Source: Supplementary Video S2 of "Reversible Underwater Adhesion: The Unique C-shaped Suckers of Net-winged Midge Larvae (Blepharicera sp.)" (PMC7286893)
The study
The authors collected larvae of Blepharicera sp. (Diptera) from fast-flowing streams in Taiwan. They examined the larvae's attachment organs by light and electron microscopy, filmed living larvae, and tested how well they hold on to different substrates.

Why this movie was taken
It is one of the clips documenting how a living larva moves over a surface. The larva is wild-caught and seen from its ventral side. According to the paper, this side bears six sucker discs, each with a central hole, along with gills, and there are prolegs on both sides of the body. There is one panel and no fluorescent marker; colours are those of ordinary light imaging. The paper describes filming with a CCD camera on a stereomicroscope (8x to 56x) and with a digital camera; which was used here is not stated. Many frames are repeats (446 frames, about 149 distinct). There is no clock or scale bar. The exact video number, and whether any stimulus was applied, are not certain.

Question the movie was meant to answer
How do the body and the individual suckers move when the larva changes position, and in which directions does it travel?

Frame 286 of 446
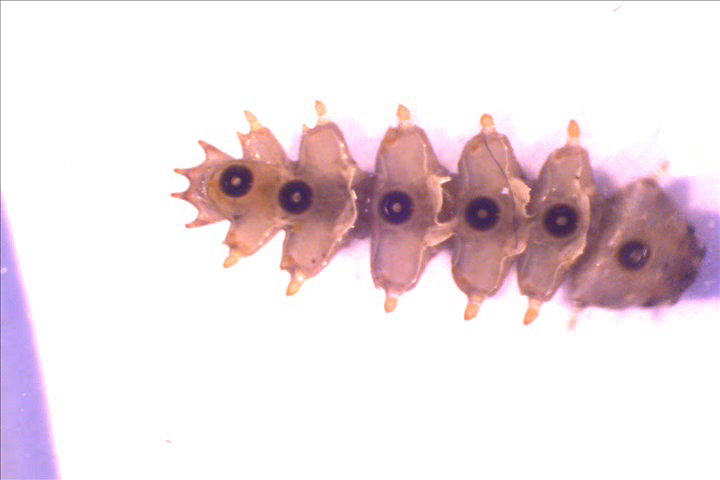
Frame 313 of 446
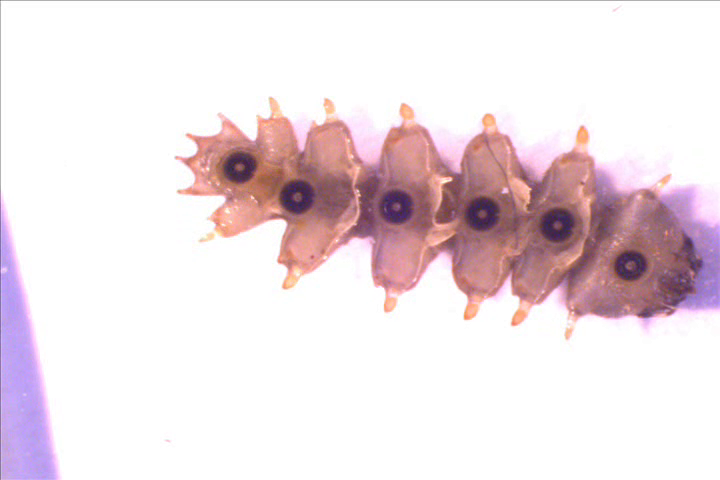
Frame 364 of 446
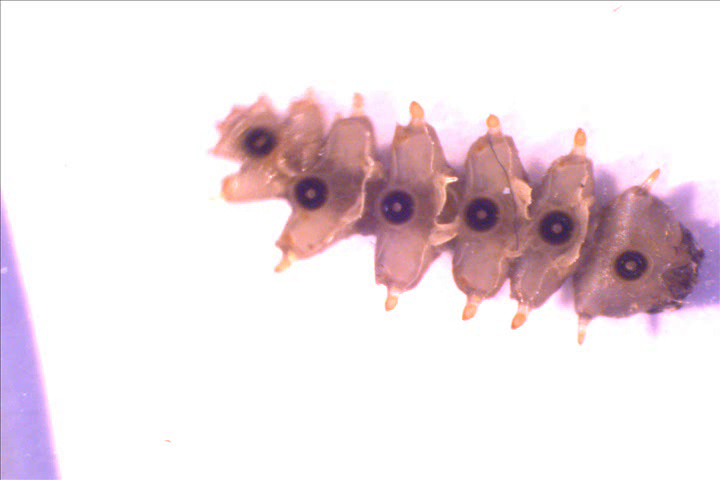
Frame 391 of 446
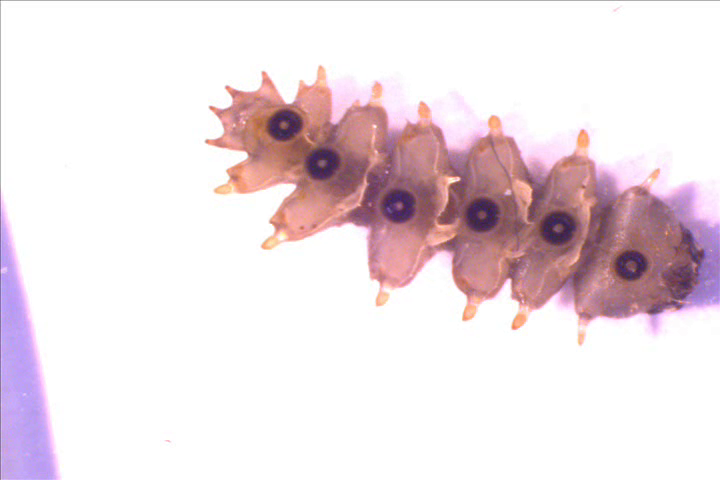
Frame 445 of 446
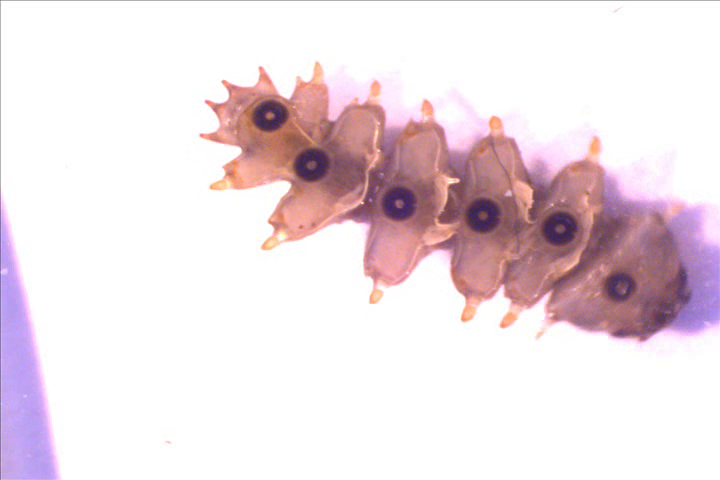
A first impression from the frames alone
The tail proleg on the side opposite the swing becomes pale and elongated, consistent with a one-sided push-off. Frames: around 305 to 318, 364 to 381 and 419 to 432 the tail shifts repeatedly toward one side, and the proleg on the trailing side is the paler, longer one, with a clear stalk and tip most distinct at 432. Its partner generally stays fuller, though it is blurred at 364 to 381. In the straighter backward steps of the fifth segment (51 and 151), both prolegs pale together. Inference: bilateral extension could accompany straight steps, while unilateral extension levers a loosened end sideways. The alternative is passive roll that turns this side outward and changes its apparent length and tone. Notes 8 and 10 recorded one-sided paling, but not the repeated match between side and swing direction.

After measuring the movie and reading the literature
Pale tail proleg fits lifting, not push-off
When the tail of this net-winged midge larva lets go and swings, the small leg-like knob on the side it swings away from turns paler and thinner, but it does the same in the one swing the other way and its tip travels with the body, so it looks like a lifted appendage rather than a planted foot pushing off.

What would decide the matter could not be tested here: whether the proleg touches the glass, bears force or is needed for turning. There is also only one tail swing in the reverse direction.

The claim was that, when the tail swings, the proleg on the far side pales and lengthens because it pushes. The paling is real. In 5 of 5 upward swings the lower tail proleg is paler and smaller than at rest before and after, weakly in the first two and clearly in the last three. It becomes a thin stalked knob, but is not clearly longer.

One-sidedness is partial. The lower pales clearly more than the upper in 3 of 5 swings, though the upper also pales in 4 of 5. In the reverse shift, 412-421, both pale equally (lower 177 to 204, upper 165 to 192), and in the straight step both pale. The same proleg paling in the reverse swing is the result the first reader said would refute the claim. Yet the upper, trailing there, pales more than in any upward swing, so direction may matter; this is one event.

A foot that levers the body should stay put. In 3 of 3 swings measured, the tip moved 28, 19 and 17 px while the sucker moved 33, 15 and 14 px. In the fastest frames it is nearly invisible.

The better account is lift-off with tilt. In 7 of 7 tail movements the lower proleg pales and the tail sucker loses sharpness. At 433, after the tail stops, the proleg is still pale; by 442 it is full. That contact makes a proleg look broad, and that tilt raises the trailing side, are inferences. Against simple defocus, the left-right difference was unrelated to sucker sharpness (rho -0.09; a check, older mask), and the proleg is fairly sharp at 373 and 430.

Elsewhere the evidence is mixed. In the main movie's first segment, the trailing proleg alone pales in 0 of 2 downward swings. In MOESM2, by eye, the opposite proleg is pale in 2 of 2 sideways head steps, as push-off predicts, and tilt too. The other three movies cannot test it.

The source passages and Figures 1, 3, 4, 5 and 6 give proleg form and a possible friction role, not movement. The nearest other paper opened, PMC8565926, concerns sucker release. Frutiger's 1998 gait study was not available. What is left is a modest record, in one larva, of tail prolegs paling as the tail steps.

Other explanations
1. Trailing proleg pushes the tail sideways (about 8%). For: lower pales more in 3 of 5 upward swings; upper pales most in the reverse shift; MOESM2, 2 of 2 sideways steps by eye. Against: in the reverse shift the lower pales just as much; both pale in the straight step; tip not planted in 3 of 3 swings measured; nearly invisible at 361 and 421-424, in fast movement; main movie, first segment, 0 of 2 downward swings with the trailing proleg alone pale. Sliding friction is not excluded.
2. Only optics, defocus and overexposure on a saturated background (about 12%). For: paling goes with lower sucker sharpness in 7 of 7 movements. Against: still thin and stalked when fairly sharp (373, 430).
3. Active retraction or pressure-driven shape change on lifting (about 8%). For: a distinct stalk appears. Against: no independent evidence; one view cannot separate it from tilt.

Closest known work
PMC7286893 (source; opened in passages): same movie; stepwise sucker release, prolegs as possible friction pads; no proleg kinematics found.
PMC8565926 (opened in passages): nearest other paper opened. Hapalothrix and Liponeura; suckers seen releasing glass, V-notch opening first. Same release-and-step; the passages read do not treat prolegs.
Frutiger 1998, 'Walking on suckers', known only as cited there: the source attributes to Frutiger six locomotion patterns, including sideways movement and re-orientation. Not found in the open collection and not read; it may describe proleg use.
Left as new: only the record, in one larva, that tail prolegs pale and thin as the tail steps.

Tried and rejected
First mask lost prolegs and took spines for the upper one. Second mask (by event) cut off seated prolegs, biasing rest values pale: with it, the lower-minus-upper difference exceeded both rests in 0 of 5 upward swings, against my description of one-sidedness. A check, which does not depend on the body mask, replaces its colour and size numbers. The upper proleg in 385-412 was often missed by the second mask. Automatic tip at 421 failed in a check and was not used. MOESM2 automated areas were contaminated by the lobe; visual reading only.

